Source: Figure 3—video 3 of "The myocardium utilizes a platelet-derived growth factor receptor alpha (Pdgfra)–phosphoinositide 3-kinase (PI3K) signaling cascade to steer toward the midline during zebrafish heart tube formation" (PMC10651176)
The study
The authors block phosphoinositide 3-kinase (PI3K) signalling in zebrafish embryos, mainly with small-molecule inhibitors, and examine the myocardial cells, which are specified as two populations, one on each side of the embryo, during early heart formation.

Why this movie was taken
To compare myocardial cell movement in live control and inhibitor-treated embryos side by side. Left panel (A): control, DMSO. Right panel (B): 20 µM LY294002 (LY), a PI3K inhibitor; treatment began at bud stage. Green: Tg(myl7:egfp), which labels myocardial cells. White lines: tracks of selected cells. Images are 3D reconstructions of confocal slices, about 4.5 min apart for about 2.5 h, beginning at the 14-somite stage; drift was corrected using the notochord tip. The printed clock is h:min:s; many video frames are repeats. No scale bar is visible. Anterior is probably up, as in the paper's other dorsal views, but is not labelled here.

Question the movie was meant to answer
How do the paths of myocardial cells compare between DMSO- and LY-treated embryos?

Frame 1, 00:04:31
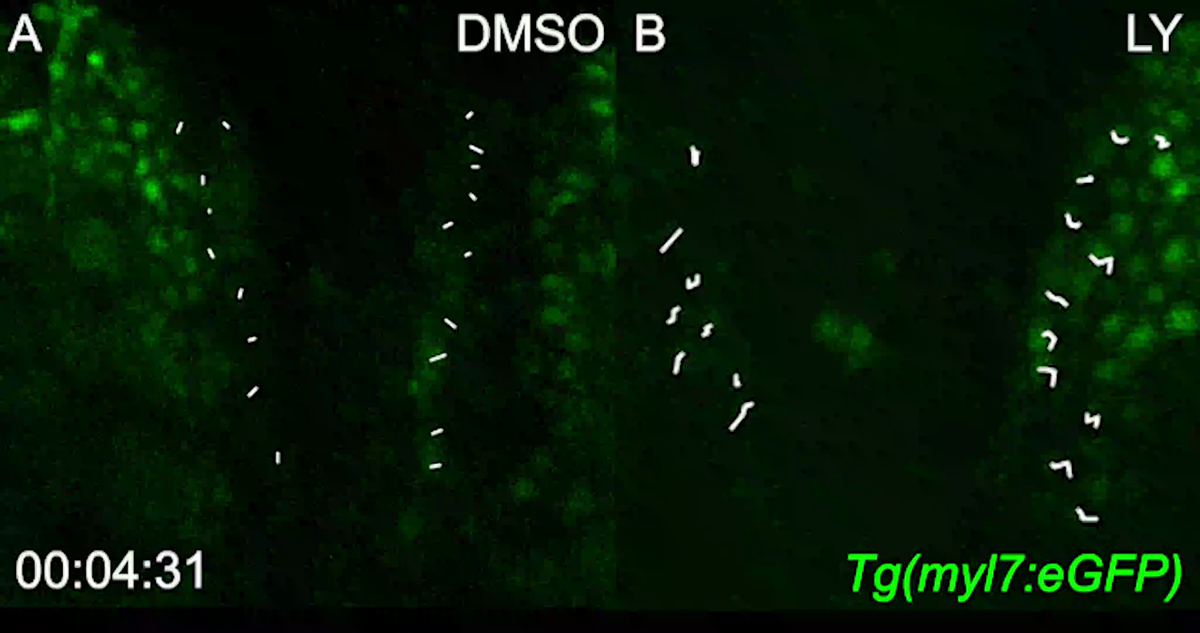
The two myocardial populations still lie apart, one on each side of the midline, at the start of cardiac fusion. In zebrafish, these cells arise in the left and right anterior lateral plate mesoderm and become epithelial sheets. They normally move medially over the endoderm, with help from fibronectin-rich matrix and endodermal cues, then merge into a ring that later extends into the heart tube. PI3K converts PIP2 to PIP3 at the membrane, which in many migrating cells helps orient protrusions. The experiment asks whether the myocardium needs this signalling for the speed or direction of its inward movement. Because LY bathes the whole embryo, an effect could also arise in the endoderm or other neighbours.

In both embryos, myl7:egfp is weak and uneven, consistent with recent onset of the myocardial programme. LY-treated cells express it too, so PI3K inhibition from bud stage has not prevented them from acquiring this identity, although one side is much dimmer. A wide, mostly GFP-poor gap separates the sides; the small midline cluster in the LY embryo is of uncertain identity. Control tracks are single short steps, too brief to establish a direction. LY tracks already contain several kinked segments, so they probably span more time points. LY cells also look about 1.4 times more widely spaced, so that panel is probably more magnified; longer LY tracks and a wider LY gap cannot be compared directly with the control.

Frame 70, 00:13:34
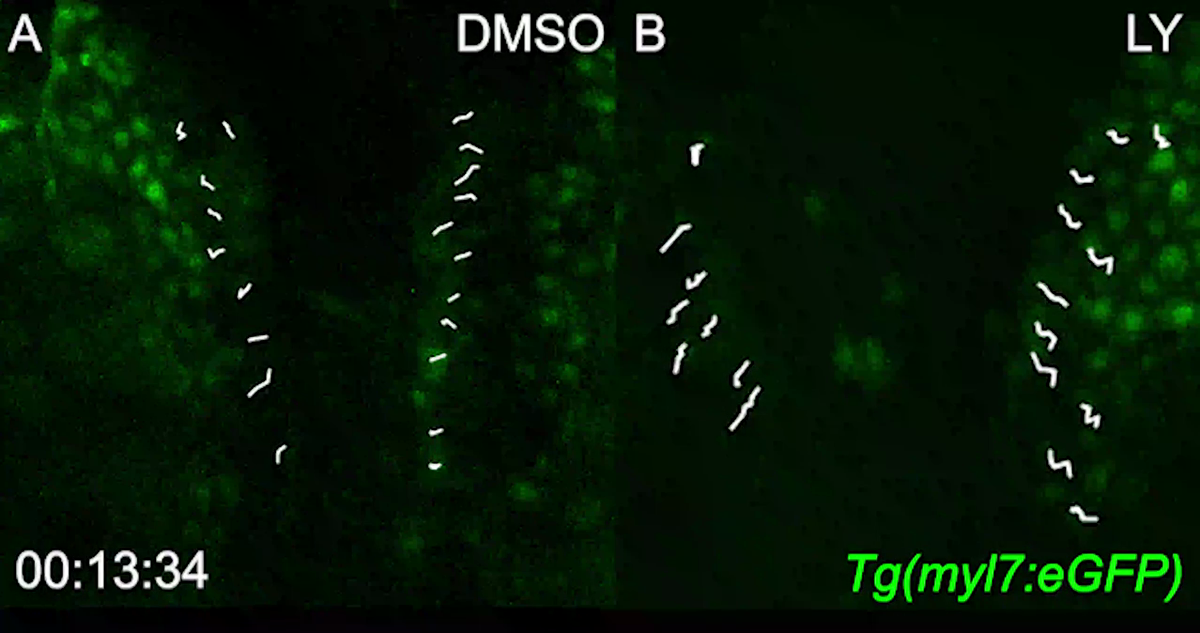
Both myocardial populations have begun to move, but fusion is still far off, as the gap between them has barely narrowed. In the control, most new steps lead toward the midline: several anterior cells on one side and posterior cells on the other advance inward, while the most posterior cells opposite scarcely progress. Neighbours moving in similar directions would fit an epithelial sheet advancing together, though the paths are still short.

The LY-treated cells are not immobile. Their tracks lengthen diagonally on both sides, partly medially and partly toward the probable anterior, with kinks retained from earlier steps. PI3K inhibition therefore leaves motility intact; if it matters here, it may be for steering movement medially, perhaps through PIP3-dependent protrusions, which this reporter cannot show. The midline cluster shifts differently from the tracked cells, which argues weakly against whole-embryo drift alone. Nine minutes is too short to compare speed, and myl7:egfp remains patchy, with no clear rise in either embryo.

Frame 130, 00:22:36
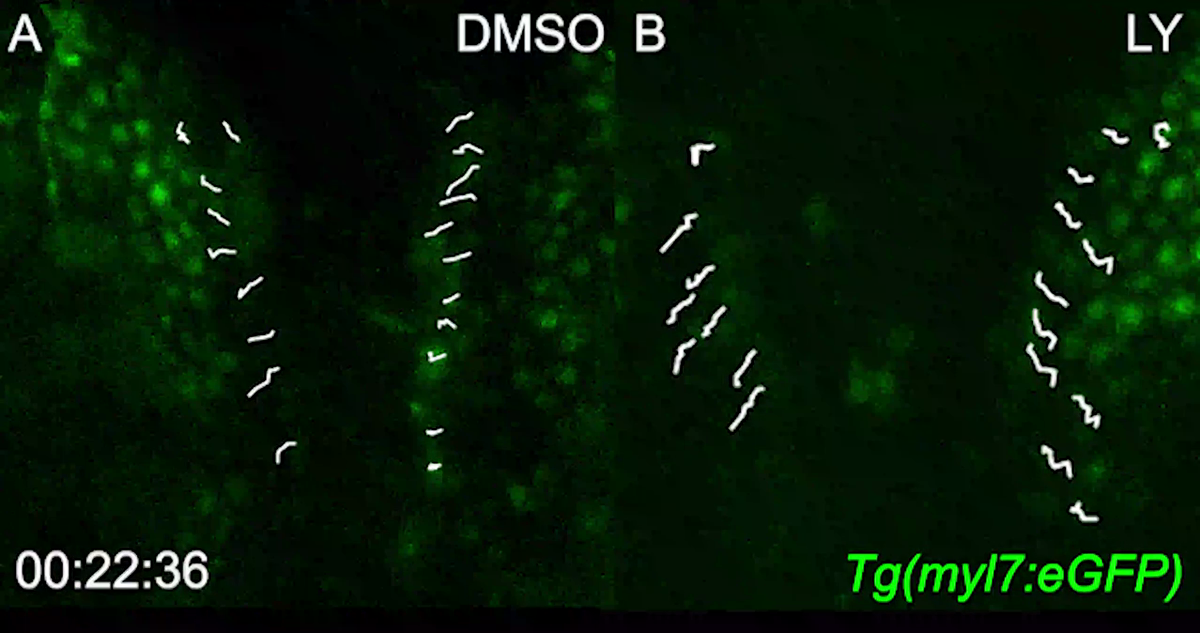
The two embryos are beginning to differ more in the direction of myocardial movement than in whether the cells move. In the control, most cells near the midline-facing edges add steps with a clear inward component. Cells at anterior to middle levels on one side slant inward and slightly backward, while those opposite move mainly medially. Neighbours roughly share a heading, as expected of a cohesive sheet, though the posterior cells on one side still make almost no progress.

In the LY embryo, cells on both sides keep advancing diagonally, with a strong component toward the probable anterior. On the brighter side, several edge cells turn further that way in the latest step, the most anterior-lateral cell curls back on itself, and its anterior neighbours barely advance. Reduced PI3K signalling may weaken the medial bias, by disturbing either protrusions or the endodermal substrate; these tracks cannot distinguish them. Small steps and one embryo per condition keep this tentative, and both gaps remain wide.

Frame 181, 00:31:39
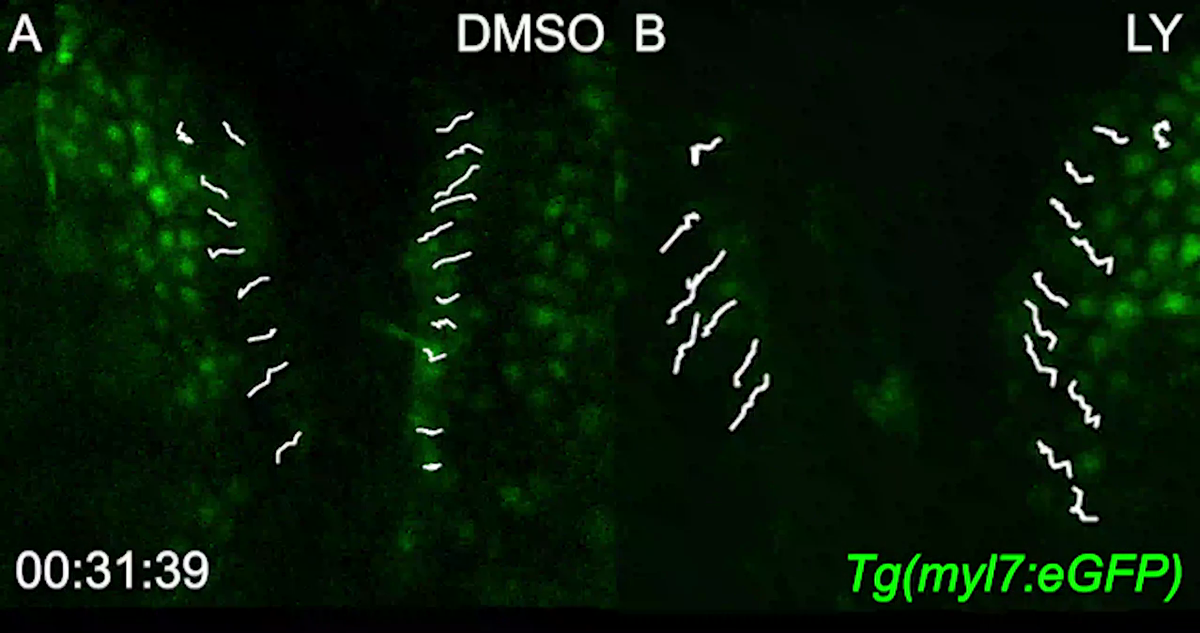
The control myocardium keeps converging on the midline, while LY-treated cells keep moving with a larger component toward the probable anterior. In the control, cells along one side's medial edge lengthen their paths inward in near-parallel, and one of the stalled posterior cells there now takes a clear medial step. On the other side, anterior cells creep inward, and the most posterior cell angles medially and forward.

In the LY embryo, several cells on the dimmer side climb steeply, as does the most posterior cell on the brighter side, while the curled anterior-lateral cell has stalled. The midline cluster drifts slightly the other way, toward the probable posterior, which again argues against simple whole-embryo drift. Motility thus persists but is less medially aimed, probably through altered protrusions or endodermal cues.

A slender GFP-positive profile now joins the more uniform control edge to the gap. It lay free near the midline at 00:13 and has since slid toward that edge, so it is probably a separate elongated cell moving outward across the gap, not a protrusion reaching in from the sheet. Both gaps remain wide.

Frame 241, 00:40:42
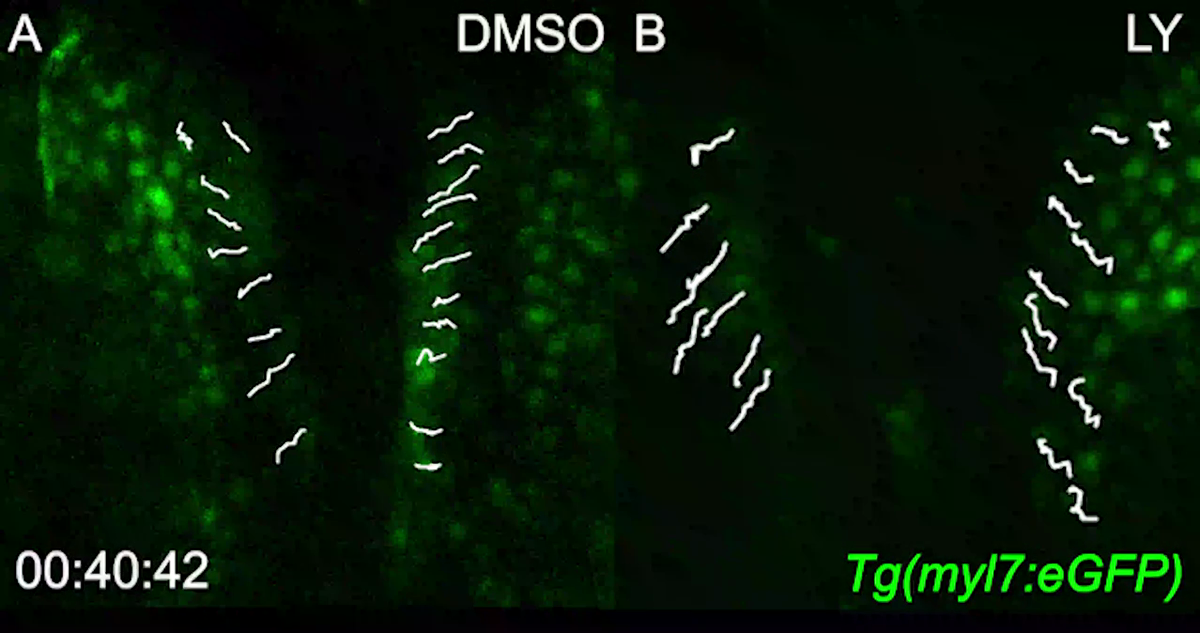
The control myocardium is still converging. Along the edge with the near-parallel paths, anterior and middle cells step inward and slightly backward, and the two most posterior cells now advance medially too, so inward movement now extends along most of that edge. One cell just anterior to them swings sharply toward the posterior while still gaining a little medially, showing that individuals can deviate within the sheet. The slender GFP-positive cell beside it shortens against the edge and can then no longer be picked out. It may have slipped beneath or into the sheet, or left the imaged depth. In other Tg(myl7:egfp) time-lapses, some GFP-positive cells near the sheets are not cardiomyocytes (PMC5298878), so it need not belong to the myocardium.

LY-treated cells progress unevenly. The two most anterior cells on the dimmer side take long steps that are about as medial as anterior, while the most posterior ones add little. On the brighter side most cells barely advance, and at least two tracks hook back laterally. Medial movement is therefore not abolished; it looks less uniform, perhaps because PIP3-dependent protrusions or the endodermal substrate guide cells less consistently. The midline cluster has drifted further posteriorly and dimmed. Both gaps remain wide.

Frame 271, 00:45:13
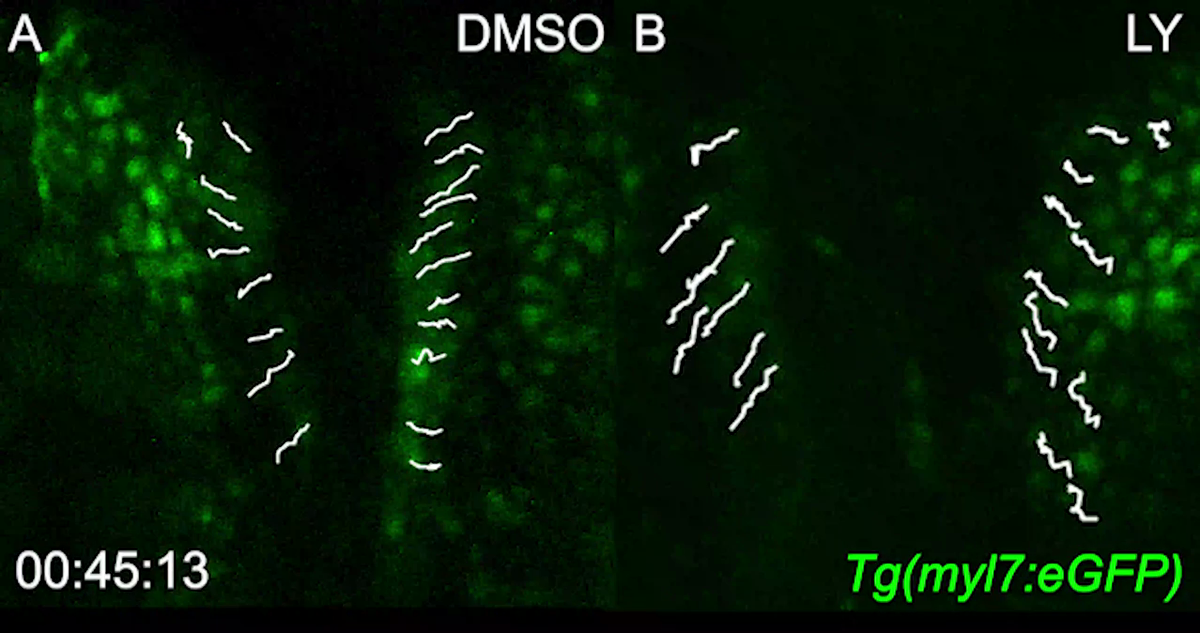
Control myocardium makes another small, coordinated step inward. Nearly every tracked cell on the side with near-parallel paths extends medially, anterior and middle cells still slanting slightly backward, and the cell that had hooked back now turns toward the midline again. Its detour was therefore brief, as expected if sheet neighbours constrain one another. The opposite side is slower: several cells creep medially, the most anterior-lateral one slips posteriorly, and one posterior cell curls back slightly.

LY-treated cells on the dimmer side still move, now with a clear medial component; the two most posterior cells and one middle cell take the longer steps, the middle cell's steeply forward. On the brighter side, a few edge cells inch medially while others add almost nothing, and one posterior cell moves forward. This single interval shows no simple loss of medial movement; inhibition, if responsible, probably makes guidance less consistent. The midline cluster looks fainter and elongated, its identity still unclear. Both gaps remain wide.

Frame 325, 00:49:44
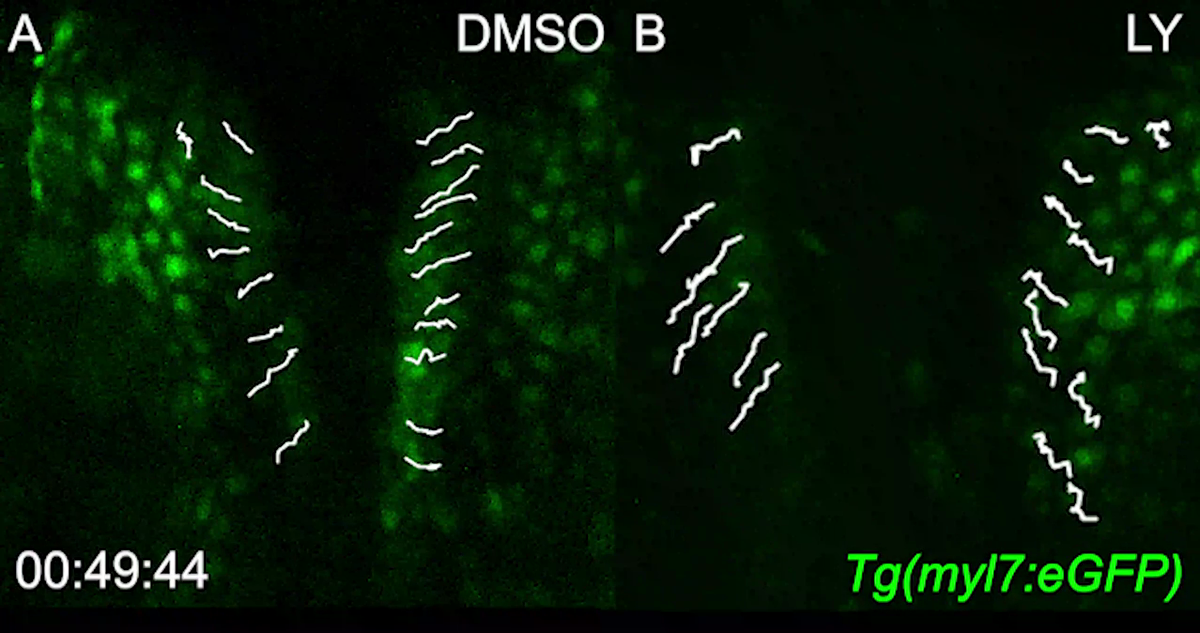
The control myocardium is still converging, but its two sides contribute unequally. On the side with near-parallel paths, nearly every tracked cell steps toward the midline, including the formerly hooked cell and the most posterior one; only the anterior member of the posterior pair hardly moves. A shared heading along most of the edge fits a cohesive sheet, whose cell contacts probably average out individual deviations. Opposite, anterior and middle cells add short medial, slightly backward steps, while the most posterior cell nudges forward without gaining medially.

LY-treated cells on the dimmer side advance patchily: two anterior-to-middle cells take clear medial and forward steps, the most anterior turns back slightly, and the posterior pair barely progress. On the brighter side, most tracks are nearly static, with small medial steps in a few edge cells. Weak, uneven inward progress is now a more consistent difference than forward deflection alone, perhaps because inhibited cells sustain directed protrusions poorly or the endoderm guides them less well. The midline cluster has become a faint, spread-out streak toward the posterior, so its cells seem to be dispersing or stretching. Both gaps remain wide.

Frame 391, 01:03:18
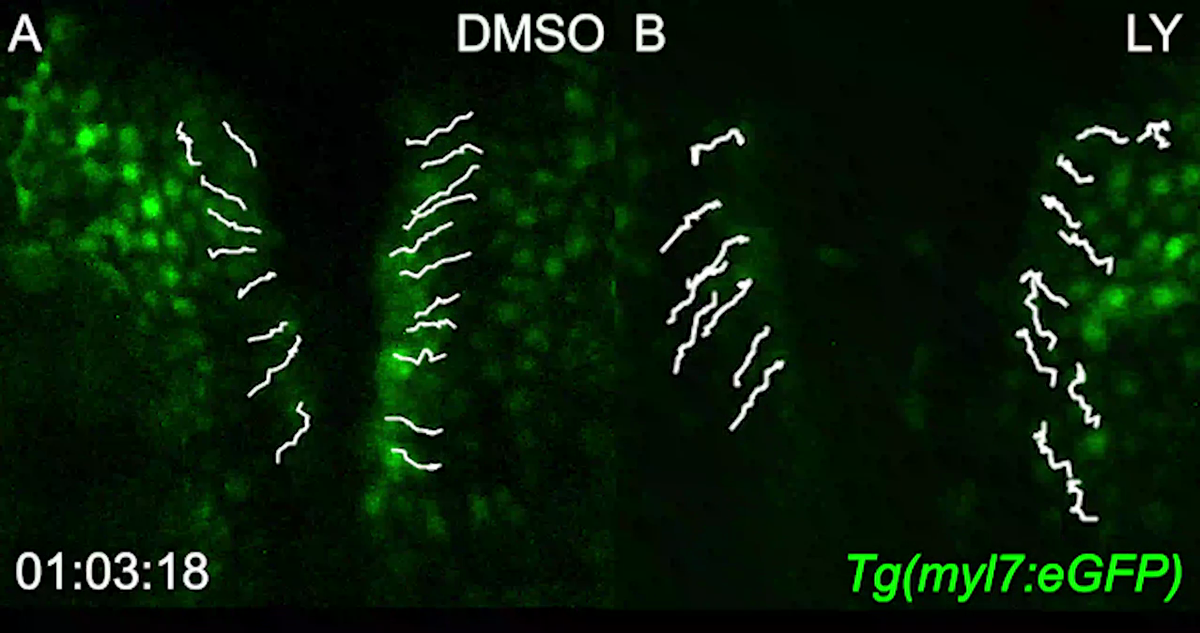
The control myocardium converges fast enough for its gap to narrow visibly, most clearly at middle levels. Every tracked cell on the more uniform side moves medially, and the formerly stalled posterior pair now takes some of the longest steps, so the whole edge is advancing. Its GFP-positive margin advances with them and looks somewhat brighter, from rising myl7:egfp expression or from more cells entering the imaged depth. Opposite, middle cells move inward and the anterior ones slant backward, while the most posterior cell hooks forward and laterally. Together these headings suggest that the sheets are starting to curve around the future ring, though that is still a guess.

LY-treated cells gain much less ground, and their gap barely changes. On the dimmer side, most make tiny forward-medial steps and the most anterior one turns back. On the brighter side, a few anterior cells inch inward, while the posterior ones mainly move forward. Motility without sustained medial progress fits weakened guidance, in the myocardium or its endodermal substrate.

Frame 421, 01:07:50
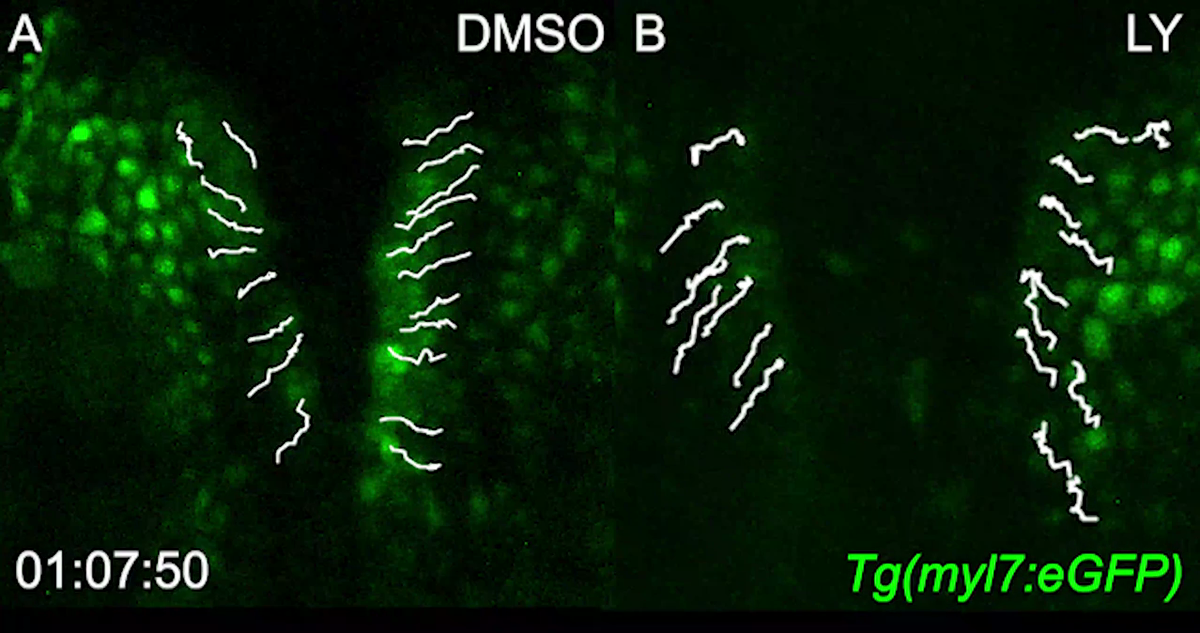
The control sheets keep converging, but unequally. On the more uniform side, nearly every tracked cell adds a short medial step, from anterior to the posterior pair, so the edge still behaves as a coherent front. Opposite, anterior and middle cells scarcely move, while three more posterior cells shift slightly medially and forward; these small steps add little to the idea that the sheets are curving around a future ring. A few cells along the advancing margin have brightened, and a GFP-positive cell has become visible among the posterior cells opposite. Rising myl7:egfp could explain both, as could cells coming into the imaged depth.

LY-treated cells gain almost no ground. On the dimmer side most tracks are unchanged; on the brighter side only two anterior edge cells inch medially, and the curled anterior-lateral cell moves posteriorly. Guidance or sustained advance remains weak, without showing where PI3K acts. Several faint GFP-positive cells, one of them elongated, lie scattered in the gap apart from both sheets. Their changing shapes and separate paths suggest motile cells rather than stray parts of the myocardial sheet.

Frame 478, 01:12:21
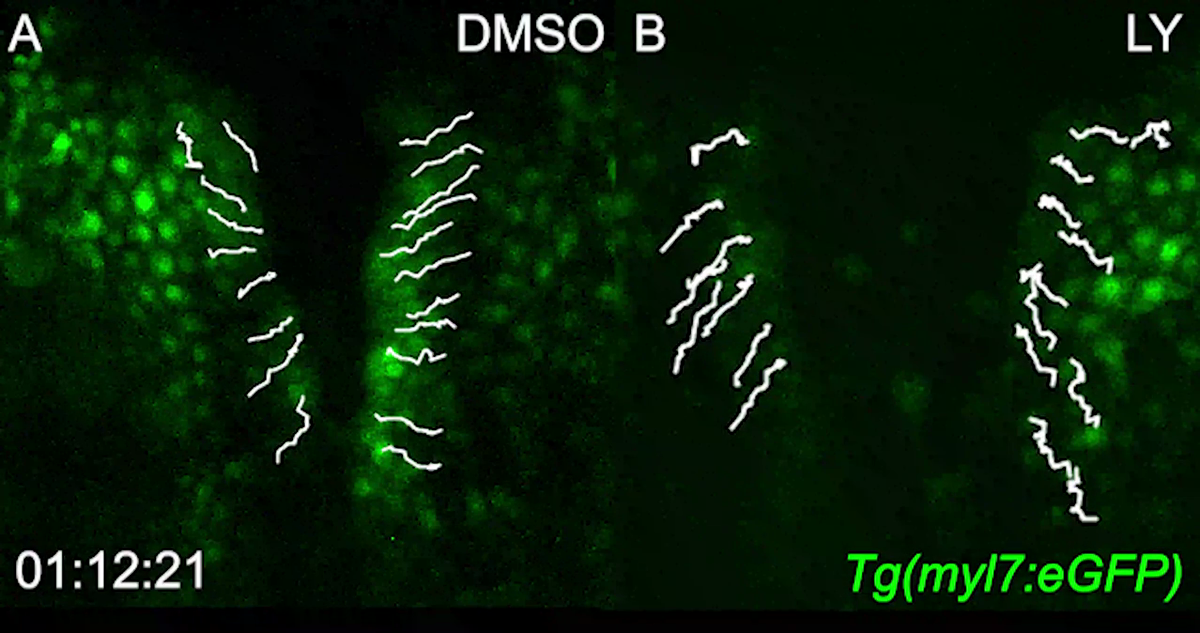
The control myocardium is still converging, and over this interval nearly all the gain comes from one side. Every tracked cell on its more uniform edge adds a short medial step, including the posterior pair, so the cells still advance together, as expected in a sheet whose contacts hold neighbours in step. Opposite, most tracks are unchanged; the most anterior-lateral cell slips slightly back laterally and the most posterior moves a little forward. The brightly myl7:egfp-positive cells lateral to that slower edge also largely hold their places, so this part of the sheet seems to be pausing as a whole, not just its margin.

LY-treated cells remain motile but gain little ground together. On the dimmer side only tiny steps appear. On the brighter side, the second most posterior cell takes the longest step, medially and slightly forward, while its more posterior neighbour moves forward instead and the leading anterior cell inches inward. Such divergent steps between neighbours fit weakened guidance or poor coordination, though 4.5 minutes cannot separate these. The midline patch now looks rounder, its identity still unclear.

